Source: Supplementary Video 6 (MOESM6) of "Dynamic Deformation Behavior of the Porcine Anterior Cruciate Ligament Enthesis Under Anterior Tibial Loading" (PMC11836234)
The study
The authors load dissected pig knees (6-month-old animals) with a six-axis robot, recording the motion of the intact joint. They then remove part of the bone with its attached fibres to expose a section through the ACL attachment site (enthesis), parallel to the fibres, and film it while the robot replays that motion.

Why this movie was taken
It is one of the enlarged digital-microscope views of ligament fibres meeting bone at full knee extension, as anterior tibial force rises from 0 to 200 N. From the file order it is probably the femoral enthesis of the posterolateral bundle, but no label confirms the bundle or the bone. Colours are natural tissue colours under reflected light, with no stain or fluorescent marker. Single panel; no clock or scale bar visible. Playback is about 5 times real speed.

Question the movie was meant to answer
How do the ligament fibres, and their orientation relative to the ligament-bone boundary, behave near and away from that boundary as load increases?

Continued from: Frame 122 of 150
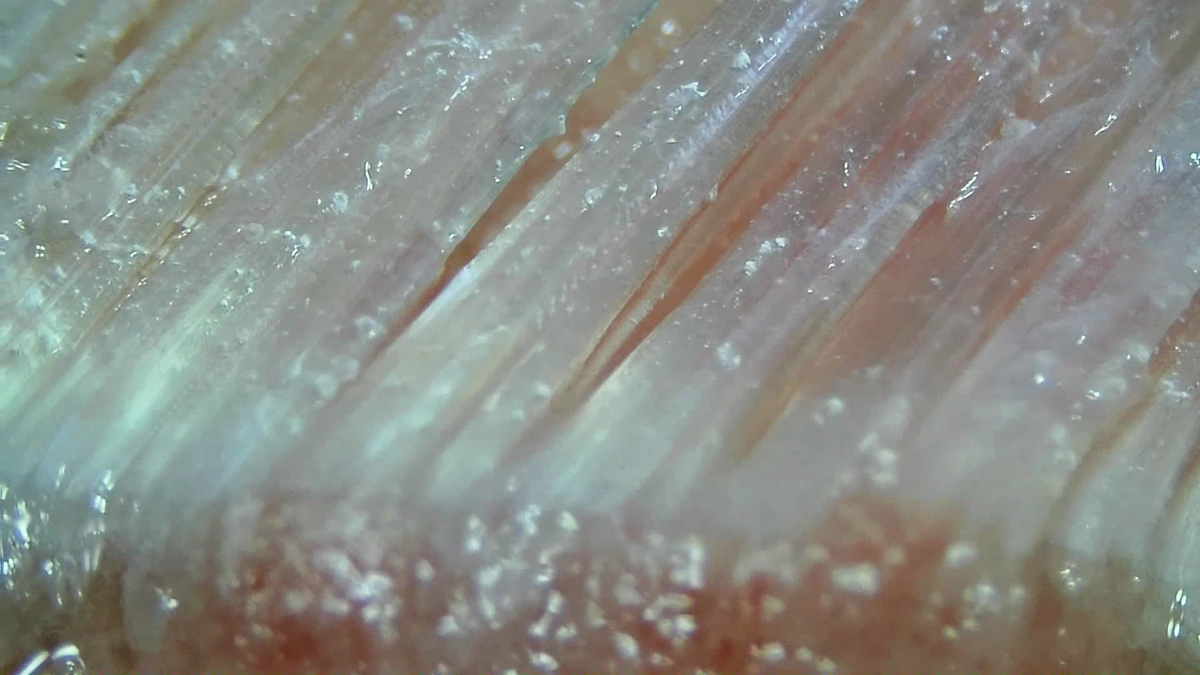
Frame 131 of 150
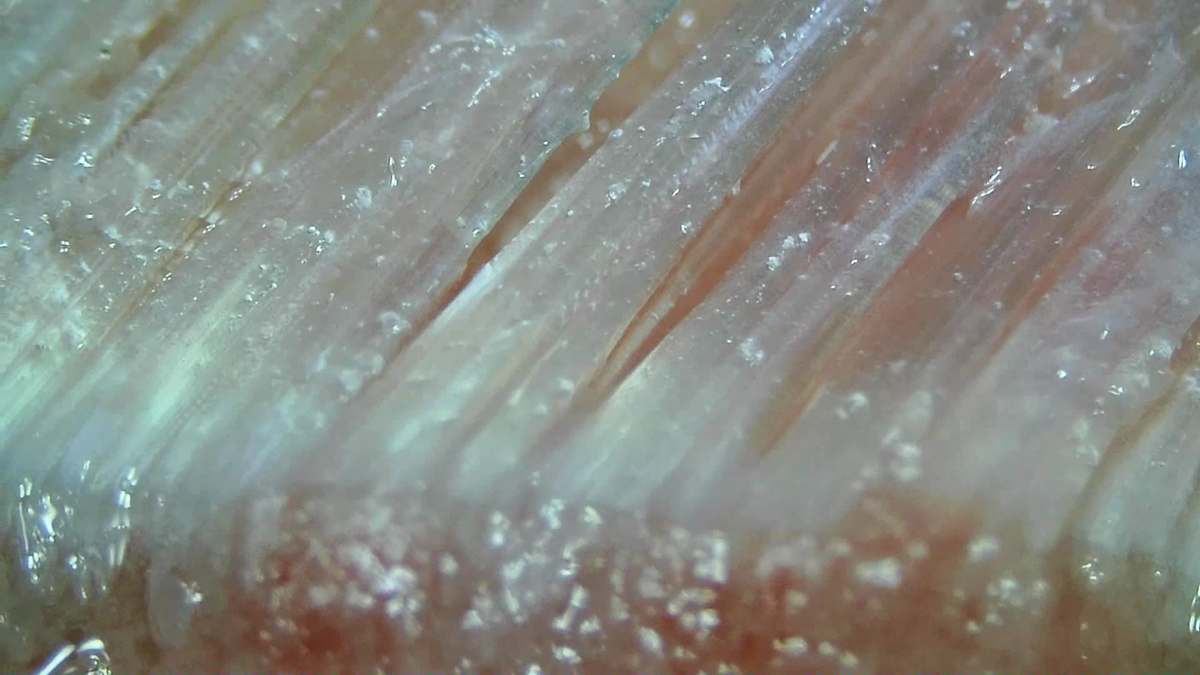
The ligament and bone are still being carried along together, and the attachment keeps nearly the fibre angle it reached earlier. Bone landmarks, fibre roots, cleft tips and fascicles well away from bone all shift steadily the same way by nearly equal amounts. Any slight extra travel, seen mainly left of the left cleft, is too small to count as renewed turning within this interval. If tension is still rising, straightened collagen and the bent transition zone are probably holding it with strains too small to see, although shared robot motion would look the same.

Faint, beaded cross-bands remain along a fascicle near the far-left insertion and in places farther out. They probably mark residual crimp, so straightening looks extensive but not complete, even late in the movie; wet-surface texture could mimic some of this.

The central cleft keeps its width with its strand continuous, the left cleft narrows slightly more, and no root pulls away, so load has not visibly separated fascicles further or damaged the attachment.

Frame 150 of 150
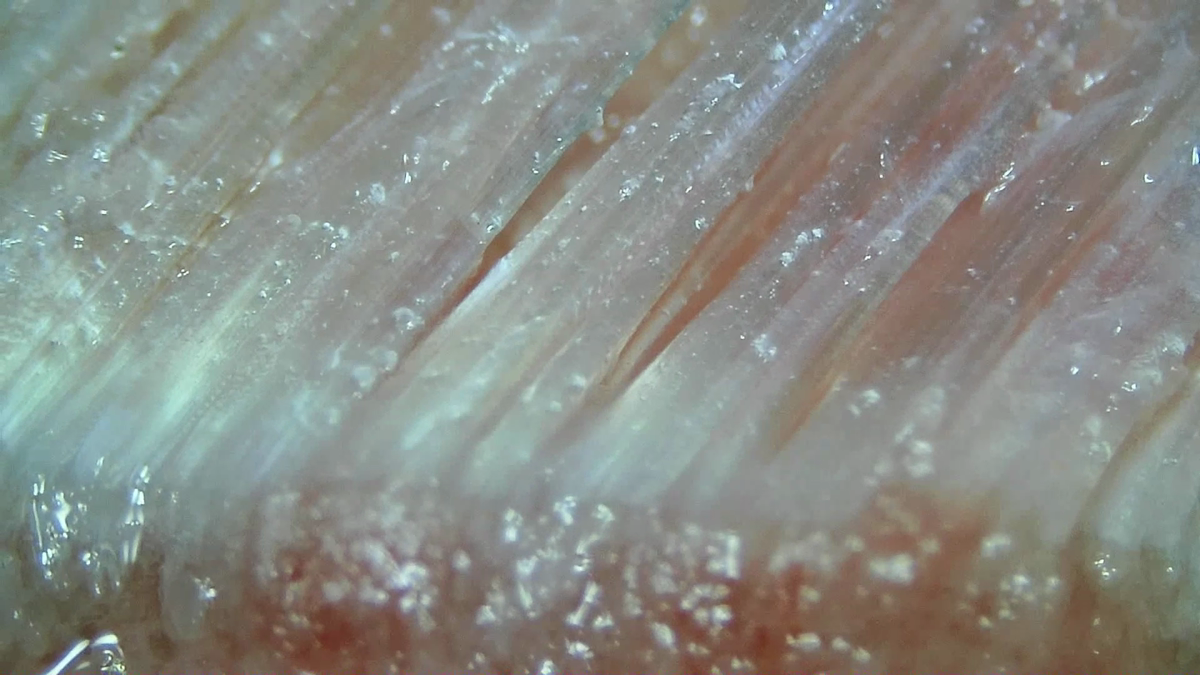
The ligament and its bone come nearly to rest together, and the attachment holds the fibre angle it reached earlier. Bone landmarks, fibre roots, cleft tips and fascicles farther out shift almost equally until about frame 136, then barely move for some ten frames. This probably marks the end of the replayed loading path, although the movie shows no force reading. In the last three or so frames everything shifts together again, now also back toward the bone side, perhaps as the robot starts its next move.

During the pause the fascicles neither spring back nor creep visibly, the beaded cross-bands near the far-left insertion persist, and no root detaches. Straightening therefore stays extensive but incomplete.

Over the whole movie, fascicles lost crimp unevenly and turned toward the boundary mainly in the first half, away from bone, while their roots changed little. The attachment zone thus probably absorbed the difference by bending or shear. The left cleft opened until about frame 69 and then narrowed by roughly a quarter to almost a half as the fascicles on its left caught up, while the central cleft stayed open over most of its length. Fascicles therefore moved partly independently and at different times, although dissection may have exaggerated it and a change in depth could contribute to the narrowing.

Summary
The ACL is a bundle of collagen fascicles anchored to bone through what is probably a fibrocartilaginous zone, which in other entheses eases a compliant cord into stiff bone. At frame 1 the ligament looks slack: crimp bands cross most fascicles but fade toward bone, and several fascicles steepen as they enter it. By frame 20 crimp is already fading, the clefts open slightly and the right-hand fascicles lean by just under a degree. From then to about frame 69 the fascicles lose crimp one after another and lean further toward the boundary, while bone and fibre roots move far less. The clefts between them widen, so neighbours do not move as one block; dissection may exaggerate this. From about frame 81 bone and ligament mostly travel together, and most fascicles turn little more. Those left of the left cleft keep gaining slightly, and that cleft narrows again. Motion nearly stops from about frame 136, then a small shared shift begins in the last few frames. Tension may still have risen in the second half, carried by straightened collagen, but robot motion alone could look the same. No root visibly tears. Times are frame numbers because the movie has no clock.

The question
Partly answered. Away from the boundary, the fascicles straighten and turn so that they lie closer to it: by frame 69, about two degrees at the far left and up to seven or eight toward the right, and the central cleft goes from about 55 to 50 degrees from the boundary. Near it, they keep their steeper entry and move little. The turning builds up over roughly the nearest quarter of the visible ligament, so bending or shear probably takes up the difference there. Frame 1 against frame 58 shows this best, while bone is nearly still; frames 92, 112 and 150 show the angle largely held, apart from about one more degree on the left. The movie gives no force reading, so angle cannot be tied to load. Strain and which bundle this is remain unresolved, and so does motion in depth, which the bone's loss of focus from about frame 60 until refocusing near frame 120 suggests.

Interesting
First, the left cleft opens until about frame 69, its tip moving closer to bone, and then narrows while the tip hardly retreats. Fascicles on its two sides may take up load at different times, the left ones later. I am fairly sure of the narrowing, less sure that it is late turning, because a change in depth between the two edges could mimic part of it. Filming with two views, or tracking surface markers in three dimensions, would test it.

Second, fascicles lose crimp at different times, and bands persist near the far-right insertion at frame 92. Staggered recruitment could spread load gradually. I am fairly sure of the unevenness, less sure that it reflects tension, because tilt and wetness alter banding. Crimp mapping under polarised light with fascicle strain tracking would test it.

Third, glints and droplets become more abundant on the fascicles between frames 1 and 92. Stretched collagen may be squeezing out water. I am unsure, since added saline or changed lighting could do this. Repeated load cycles on a blotted surface, with unloaded controls and dyed bath fluid, would help.

